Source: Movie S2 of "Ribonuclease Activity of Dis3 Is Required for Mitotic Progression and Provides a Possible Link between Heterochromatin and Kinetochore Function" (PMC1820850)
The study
The authors use a cold-sensitive mutant, dis3-54, of the fission yeast Schizosaccharomyces pombe to ask what Dis3, a ribonuclease subunit of the RNA-processing exosome, does in mitosis and chromosome segregation.

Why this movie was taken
It follows microtubules in a living dis3-54 cell at 20°C, the restrictive temperature. It is the second of two cells filmed at 20°C; another movie shows the mutant at 33°C, the permissive temperature. The cell expresses GFP-tagged α2-tubulin (Atb2), integrated in the chromosome under the inducible nmt1 promoter, so the bright signal reports microtubules, including the mitotic spindle. Single greyscale panel with the cell outline visible, taken on a confocal microscope with temperature control. The paper gives 30 s intervals for about 90 min; the file has 199 frames, and it is not stated that each frame is one time point. No clock or scale bar is visible in the first and last frames.

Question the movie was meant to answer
How do the length and shape of the spindle change over time in this mutant cell at 20°C?

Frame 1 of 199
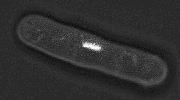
This fission yeast cell is already in mitosis: its GFP-Atb2 tubulin is concentrated in one short, straight bar near the cell middle, roughly along the long axis, while the rest of the cytoplasm shows no clear long microtubule bundles. In other work, interphase bundles disassemble at mitotic entry and tubulin is rebuilt into a spindle inside the intact nuclear envelope, between two spindle pole bodies. Motors and crosslinkers hold antiparallel microtubules together while others capture kinetochores. The spindle then normally stays near 2–3 µm until every chromosome is attached to both poles; the checkpoint releases the APC/C, cohesin is cut, and anaphase B sliding drives the spindle almost to the cell ends.

Here the bar spans only about an eighth of the cell length, probably around 2 µm for a typical dividing cell, and no septum is visible, which fits a prometaphase or metaphase spindle. Chromosomes and kinetochores are unlabelled, so their attachment cannot be judged, nor can we tell how long the spindle has been this short.

The experiment asks whether, with Dis3 impaired at 20°C, this spindle elongates on time, stalls or loses its shape. Cold itself slows mitosis, so a delay alone would need a wild-type comparison at 20°C.

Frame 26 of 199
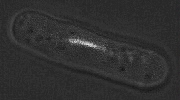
The spindle is lengthening slowly: its GFP-Atb2 bar roughly doubles, from about an eighth to nearly a quarter of the cell length, through small gains rather than one rapid burst. It also becomes thinner and dimmer, probably because antiparallel microtubules slide apart, leaving fewer microtubules per cross-section, although bleaching and focus drift could contribute.

If each frame is one 30 s time point, this took about 12 min, a guessed 0.1–0.2 µm/min. In wild-type cells at warmer temperatures, anaphase B typically runs several times faster. This could therefore be a metaphase spindle creeping outward before chromosome separation or a slow, cold anaphase; without a chromosome marker, the movie cannot distinguish them.

The spindle stays a single, nearly straight bundle along the cell axis. One half briefly looks broad or faint and then recovers, so spindle tilt or focus is more likely than collapse. No septum has formed.

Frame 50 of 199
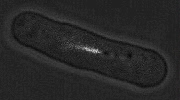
The spindle first keeps lengthening and then stalls. Its GFP-Atb2 bar goes from a little over a fifth of the cell length to nearly 0.28 by about frame 35, at roughly the same slow pace as before and almost entirely by one pole moving toward its cell end. It then holds at about 0.26–0.28 until frame 48 instead of accelerating toward the cell ends. If frames are 30 s apart, the plateau lasts about 6 min. It weakens the idea of a steady, slow anaphase B and favours a spindle held before full elongation, in which outward sliding is balanced by inward pull from kinetochore microtubules and still-joined sister chromatids. An active checkpoint could hold it this way, as could weak sliding forces in the cold; neither is visible here.

By the end, only one half of the GFP-Atb2 bar is sharp, with a faint, diffuse continuation where the other half lay. Because focus shifts partway through and the bright half changes sides, this is probably tilt out of the focal plane, so shortening or loss of microtubules is not established. The spindle remains essentially straight, and no septum has formed.

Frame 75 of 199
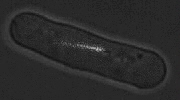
The spindle does not lengthen steadily here: it first draws in, then recovers, still without rapid anaphase elongation. Soon after frame 50 both ends move inward and the GFP-Atb2 bar falls to about a fifth of the cell length. It stays that short, as one bright continuous bundle, through about frame 61, returns to a quarter by frames 65–68, and reaches about 0.27 by frame 75. If frames are 30 s apart, the dip lasts some 6–8 min. Kinetochore microtubules and cohered chromatids could have pulled the poles back while sliding was weak, which would suit a metaphase-like balance of forces. A spindle tipping out of the focal plane would also look shorter, although it would need a steep tilt, and blurring of one end at a time shows that some tilt is present.

The half that had faded is sharp again by frame 53 while the opposite end blurs, and by frame 75 the original half is dim once more, which argues against lasting microtubule loss. The bar later becomes thinner again as it lengthens, as expected if antiparallel microtubules slide apart with little added polymer, though focus and bleaching may contribute.

The spindle has now spent more than 35 min below a third of the cell length. It stays nearly straight, with no clear buckling or breakage, and no septum has formed.

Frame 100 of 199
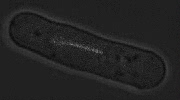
The spindle is still elongating only at a creep, with no anaphase burst. Measured when both ends are sharp, its GFP-Atb2 bar goes from a little over a quarter of the cell length to just under a third, mostly in the second half of the interval. If frames are 30 s apart, that is probably below 0.1 µm/min, and the spindle has now stayed at or below a third of the cell length for nearly 50 min.

The half that was dim at frame 75 soon returns, and the spindle then shows as one continuous bundle from end to end. This strengthens the tilt explanation and argues against lasting microtubule loss. The spindle also swings a few degrees closer to the cell axis, perhaps as its lengthening nucleus meets the side cortex.

At frame 100 the bar is dimmer and slightly bowed, but one faint frame cannot establish bending. Outward sliding is probably still weak or opposed by unseparated chromatids. No septum has formed.

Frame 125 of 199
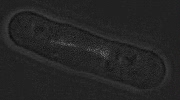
The spindle keeps creeping outward and still shows no anaphase burst. Its GFP-Atb2 bar goes from just under a third to a little over a third of the cell length, mostly by one pole moving toward its cell end, although focus shifts make intermediate lengths unreliable. If frames are 30 s apart, it has spent about an hour in this slow regime.

What is new is a dim gap near the spindle middle at frame 125, dividing the signal into two roughly aligned segments. Antiparallel microtubules from the two poles normally overlap here, so the gap could mean that the overlap is thinning or starting to fail. Equally, the middle may have bowed out of focus: the segments meet at a slight angle, and the bar was faint but traceable shortly before. One pole also looks broad and grainy, more likely from defocus than splayed microtubules.

Breakage would need the gap to persist or the halves to separate. No septum has formed.

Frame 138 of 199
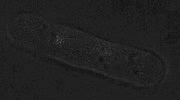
The spindle is still one connected structure and has paused again at a little over a third of the cell length, with no net gain beyond focus error over what would be about 6 min at 30 s per frame. The central gap at frame 125 was not breakage: by frame 129 a thin GFP-Atb2 thread joins the two halves in nearly a straight line, so the midzone overlap had not failed then.

Tubulin signal then becomes weighted toward the two pole regions, with only a faint thread between them. Probably few microtubules span the middle, while shorter ones, perhaps kinetochore microtubules that have not shortened, remain near the poles; defocus could exaggerate this.

At frame 138 one compact spot and a diffuse patch remain near the former spindle ends, but the cell outline changes contrast too, so the focal plane has shifted. The missing middle therefore cannot be read as disassembly. No septum is visible.

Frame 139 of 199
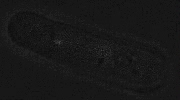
The spindle shows no measurable change over this single frame step, probably about 30 s. Its two GFP-Atb2 masses, a compact one toward one cell end and a diffuse one toward the other, keep almost the same separation, so the poles have neither sprung apart nor collapsed together. A spindle that had lost its midzone might be expected to let its poles drift or be pulled inward, but one interval is too short to test this.

No microtubule thread can be traced between the masses. The cell outline changes contrast again, so the focal plane is still moving, and a thin midzone bundle could easily be missed. The slightly tighter, dimmer pole signal is within the same focus effect and is not evidence of depolymerisation. Whether the midzone survives therefore remains open until focus returns. No septum is visible, giving no sign of mitotic exit.

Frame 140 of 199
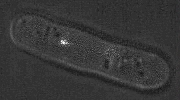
The spindle has not measurably changed length. The two GFP-Atb2 masses shift with the whole cell and stay nearly the same distance apart, a bit under a third of the cell length between their centres, so the poles are neither separating nor collapsing together. The brighter pole is not evidence of new polymer, because the background brightens too and focus or exposure has changed.

This clearer view shows one pole region as a compact cluster with a short, faint tail toward the cell middle, probably the start of the spindle bundle. The other pole region remains diffuse, as expected if the spindle is tilted and that end lies out of focus. No continuous thread can be traced between them even now, so a sparse or lost midzone is somewhat more plausible than before. Tilt could still hide a thin bundle, however, and the steady spacing gives no sign of release. No septum is visible.

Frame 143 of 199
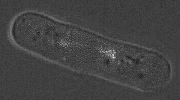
The spindle keeps its length but now shows that both halves still hold polymerised tubulin. The GFP-Atb2 masses stay a bit under a third of the cell length apart, and the whole structure spans about a third, so it is neither elongating nor collapsing over what would be about 1.5 min. As focus moves back and forth, the masses take turns being sharp, too quickly and reversibly for microtubule assembly and loss; this supports a tilted spindle.

The pole region that looked diffuse at frame 140 resolves into a short, elongated bundle reaching toward the cell middle, so its earlier spread was largely defocus. This bundle lies at a slight angle to the line joining the two halves, which could mean a bowed spindle or a weakened midzone acting as a hinge, although grainy signal makes the angle uncertain. Faint grains lie between the halves, but no continuous thread can be followed, so midzone continuity remains unresolved. No septum is visible.

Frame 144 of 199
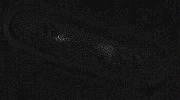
The spindle has not measurably changed over this single step, probably about 30 s. Its two GFP-Atb2 masses move together with the cell and stay a bit under a third of the cell length apart, so the poles are neither being pushed apart nor pulled together.

The drop in tubulin signal is not depolymerisation, because the background and cell outline darken with it, pointing to a change in focus or exposure. The masses also swap sharpness again: the half that was a bright, elongated bundle at frame 143 is now diffuse, while the other is a compact streak with a short tail toward the cell middle. This again fits a tilted spindle, and the angled, hinge-like half cannot be checked here.

No thread can be traced between the halves, but so dim a frame could not show a thin midzone bundle, so its continuity stays unresolved. The outline is too faint to judge septation.

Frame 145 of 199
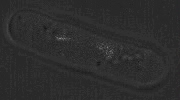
The spindle again holds its length over this single step, probably about 30 s. Its two GFP-Atb2 masses stay a bit under a third of the cell length apart, so the poles are neither separating nor being pulled together. The tubulin signal returns together with the background and cell outline, confirming that the dimness at frame 144 was not depolymerisation.

One half now resolves into a short, thin, straight bundle, so it still holds polymerised microtubules, while the other stays broad and grainy, as expected if it lies out of focus. The sharp bundle points slightly off the line joining the masses, and the diffuse half leans the opposite way. That would fit a bowed or hinged spindle, but the grainy half makes its angle unreliable.

No thread crosses the middle, so midzone continuity remains unresolved. Faint patches beyond the diffuse half are probably cytoplasmic granules, since they appear with the outline, rather than new astral microtubules. No septum is visible.

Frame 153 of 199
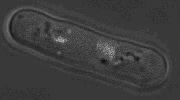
The spindle is still stalled: over what would be about 4 min at 30 s per frame, its two GFP-Atb2 masses stay a little over 0.3 of the cell length apart, neither driven outward nor pulled together. Brightness drops and then rises sharply along with the cell outline, so it does not report tubulin loss and regrowth.

The better signal says more about the middle. Around frames 150–152, as both halves become bright, a very faint band of tubulin signal lies between them, slightly to one side of the straight line joining the masses, and at frame 153 it cannot be followed. The midzone is therefore probably sparse, and perhaps gently bowed, rather than lost. A few antiparallel microtubules there would explain why the halves neither recoil nor drift, although the nuclear envelope or chromatin might also hold them in place.

One half remains a short, compact bundle, while the other stays broad through several focus shifts. Persistent defocus is likely, but splayed microtubules cannot be excluded. The now clear outline shows no septum, so there is still no sign of cytokinesis.

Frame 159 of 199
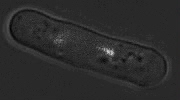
The spindle is still held at about a third of the cell length, and its halves now prove to be connected. As focus sweeps through the cell, a thin GFP-Atb2 thread becomes clear at frames 156–158, running from one compact pole-side mass across the middle toward the tapered tip of the other half. This supports a sparse midzone bundle, often out of focus, rather than a failed midzone. Its fading by frame 159 accompanies another focus and brightness change, so it does not show breakage.

The thread and the tapered half meet at a shallow angle, and that half stays slanted whenever it is sharp in these frames. A gently bowed spindle is therefore more likely than before. Outward sliding may be pushing against poles that resist separation, probably because of unseparated chromatin or the nuclear envelope, neither of which is labelled. The half that looked splayed also tightens into a narrow bundle, favouring defocus. No septum is visible.

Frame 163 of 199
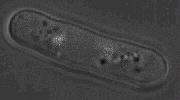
The spindle is still stalled. Over what would be about 2 min at 30 s per frame, its two GFP-Atb2 masses stay a bit under a third of the cell length apart, so the poles are neither driven outward nor pulled together. The halves trade sharpness almost every frame, one a narrow streak while the other is a diffuse patch, too reversibly for microtubule loss and regrowth. This again fits a tilted spindle that still holds polymer at both ends.

At frame 161 the sharp half lies nearly along the line joining the masses, whereas it was more slanted at frame 159, so the slant has not lasted and bowing is less certain. The midzone thread is not visible now, but these focus changes could easily hide so sparse a bundle.

Bright grains beyond the diffuse half alternate with dark ones as focus changes, so they are probably refractile granules, not astral microtubules. No septum is visible.

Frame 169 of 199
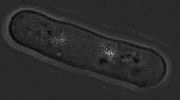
The spindle is holding, or at most creeping. Over what would be about 3 min at 30 s per frame, its two GFP-Atb2 masses go from just under to about a third of the cell length apart, a gain of about 0.01 of the cell length that is no larger than the error of locating blurred ends. It is now nearly 85 min into the movie.

What strengthens here is the case for a bowed spindle. While one half is fairly sharp (frames 164–168), it is a short bundle whose inner end points toward one side cortex rather than straight at its partner. At frame 169 the other half comes into focus, and its fainter inner extension leans toward the same side. Two halves leaning the same way suggest an arch, as expected if sliding compresses a spindle whose poles cannot separate. A weak midzone acting as a hinge would look similar, and the grainy signal makes both angles approximate.

The first half's dimming at frame 169 comes with darkening of the whole cell and a focus shift, so it does not show depolymerisation. No midzone thread can be traced, which leaves the arch's middle unseen, and no septum is visible.

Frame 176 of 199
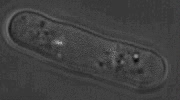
The spindle is still far short of full anaphase length, but one pole region may have crept outward. The distance between its two GFP-Atb2 masses rises from a bit under to a bit over a third of the cell length, over what would be about 3.5 min at 30 s per frame. Most of the gain comes from one half as it loses focus and spreads, so slow residual sliding is only tentative, and nothing resembles rapid anaphase B.

That half changes from a compact cluster into a faint streak across the cell axis, while its partner tightens into a short, bright bar. The exchange again fits a tilted spindle. The streak could also be short, splayed microtubules at the pole, but its dim, grainy texture makes defocus likelier.

The sharp bar now lies almost along the line joining the halves, so the arch I favoured at frame 169 is less secure. No midzone thread can be traced, and no septum is visible.

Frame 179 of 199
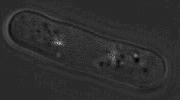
The spindle keeps the small gain seen by frame 176 and adds nothing measurable over what would be about 1.5 min at 30 s per frame: its two GFP-Atb2 masses stay about 0.35 of the cell length apart. The outward step of one pole region has not reversed, which makes slow residual sliding likelier than an error in locating a blurred end, although the rate remains tiny beside a normal anaphase B.

That region's faint streak across the cell axis draws back into a grainy patch by frames 178–179, even as the whole cell darkens. Such quick reversal favours defocus over splayed microtubules. The other half stays a short, bright bundle, so some polymer persists there, but no midzone thread can be traced.

The cytoplasmic granules lie mainly on the cell-end side of each mass, leaving a smooth zone between them. This is probably where the nucleus excludes granules, with the poles near its edges, but without a nuclear marker we cannot tell whether chromatin has separated. No septum is visible.

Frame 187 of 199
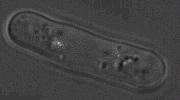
The spindle is creeping outward again, still far short of full anaphase length. Its two GFP-Atb2 masses go from about 0.35 to about 0.37 of the cell length apart over what would be 4 min at 30 s per frame, and the moving half is again the one nearer the coarse granules. That half tightens into a compact cluster at frame 182, clearly nearer its cell end than at frame 179, then fades to a faint spot slightly farther out by frame 187 while its partner stays bright. Slow sliding, or a weak pull on one pole from outside, would explain such one-sided movement; the last step rests on a weak landmark.

Here the background brightens as that half fades, so overall darkening cannot explain it. Local microtubule loss is possible, but the neighbouring granules become crisper at the same time, so focus has probably moved off this end of a tilted spindle. Its return would settle the matter.

The bright streak beside it follows a dark arc of granules, so it is probably a refractile organelle edge rather than a new curved microtubule bundle. No midzone thread or septum is visible.

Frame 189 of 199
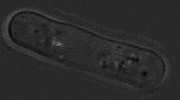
The spindle shows no measurable change over these two steps, probably about a minute, with its two tubulin masses still a little over a third of the cell length apart. The half that had shrunk to a faint spot at frame 187 now shows as a broad, grainy patch of GFP-Atb2 in the same place. Even as the whole cell darkens, this weak signal spreads over the pole region, so tubulin there has probably not been lost but lies out of focus. That favours tilt over local depolymerisation, although only a sharp bundle at that end would settle it.

The partner half remains a compact, short cluster, and its dimming follows the overall darkening. The bright streak along the granule arc breaks up and fades as the granules change contrast, which supports a refractile organelle edge rather than a microtubule bundle. No midzone thread can be traced, so its continuity is unresolved here, and no septum is visible.

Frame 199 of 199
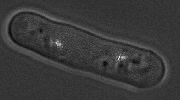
The spindle ends the movie longer than before but still short of full anaphase length. Its two GFP-Atb2 masses lie about 0.4 of the cell length apart; the gain since frame 189 is within the error of locating that blurred end, but the pole region near the coarse granules now lies clearly beyond where it was when last sharp, at frame 182. Both halves fade by frames 192–194 and brighten together with the cell by frame 196. The half that had dwindled then tightens into a short, bright bundle, so lasting microtubule loss at that end, left open at frame 187, is now unlikely.

Both halves are fairly sharp at once, yet no thread joins them, so simple tilt no longer explains the unseen middle. The midzone is probably sparse, broken or bowed out of plane. At frame 199 both inner ends lean slightly toward one side, but toward the opposite cortex from frames 164–169, and neighbouring granules blur one of them, so a lasting arch is not supported.

From about an eighth of the cell length, this spindle crept outward over roughly 90–100 min, with pauses and one temporary dip, without an anaphase burst or visible septum. That fits restrained chromosome separation or weak sliding; deciding needs chromatin markers and wild-type cells at 20°C.

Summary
GFP-Atb2 reports a mitotic spindle, which normally elongates as motors slide antiparallel microtubules apart once cohesin is cut. In this dis3-54 cell the spindle starts as a compact bar, 0.12 of the cell length. It reaches nearly 0.28 by frame 35 (about 17 min if frames are 30 s apart), mostly as one pole moves. After a plateau its visible length dips to about 0.20 at frames 52–61, through a brief contraction or tilt, and recovers. It then creeps to about 0.36, end to end, by frame 125, thinning and dimming.

The signal becomes two pole-side masses. A thin thread joins them at frames 129 and 156–158; none is detected from frame 161 on. Centre to centre, the masses are about 0.29 of the cell length apart at frame 144, 0.33 at frame 169 and 0.40 at frame 199 (about 99 min). Nearly all of this late gain comes from the pole near the coarse granules. I saw no rapid elongation to the cell ends and no septum. Restraint by unseparated chromatids or weak sliding could explain this; neither is visible.

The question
The movie answers this for one cell. The spindle lengthens slowly, with pauses and one dip, from 0.12 to about 0.37 end to end (frame 125), and its masses are still separating at frame 199. Shape changes from a compact straight bar to a thin bundle, then to two masses with a sparse or unseen middle. A gentle bow is suggested at frames 156–159 and 164–169, but not established.

The paper's other 20°C cell also stays short, at about a third of its cell length. The 33°C mutant cell elongates nearly to its ends and forms a septum; its fast phase covers roughly ten times more cell length per frame than the late creep here, if frame spacing is alike. In other work, cold slows wild-type anaphase B, but across 15–40°C most wild-type cells elongate in the usual three phases to a similar final length [PMC10823497]. Cold alone is thus an unlikely full explanation, but these movies include no wild-type control.

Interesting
1. One pole does nearly all the early moving (to frame 35), and the other nearly all the late moving (frames 144–199), when no midzone thread is seen. A few antiparallel microtubules may still push, or one pole may be pulled from outside. Confidence is high for the asymmetry, low for its cause. Image Ase1 and pole markers in z-stacks, then cut the midzone by laser: recoil inward would show that it pushes.

2. The dip at frames 52–61 could be poles pulled back by kinetochores and cohered chromatids, or a spindle tipping in depth. Confidence is moderate that the projected length fell, low for the cause. Tracking both poles in three dimensions with a kinetochore marker would separate these.

3. Polymer remains concentrated near both poles late in the movie (frames 169 and 199), with a smooth, granule-poor zone between. Kinetochore microtubules may have failed to shorten around a stretched, undivided nucleus. Confidence is moderate for the distribution, low for the interpretation. Label the nuclear envelope, chromatin and kinetochores; deleting mad2 would test whether the checkpoint sustains the delay.

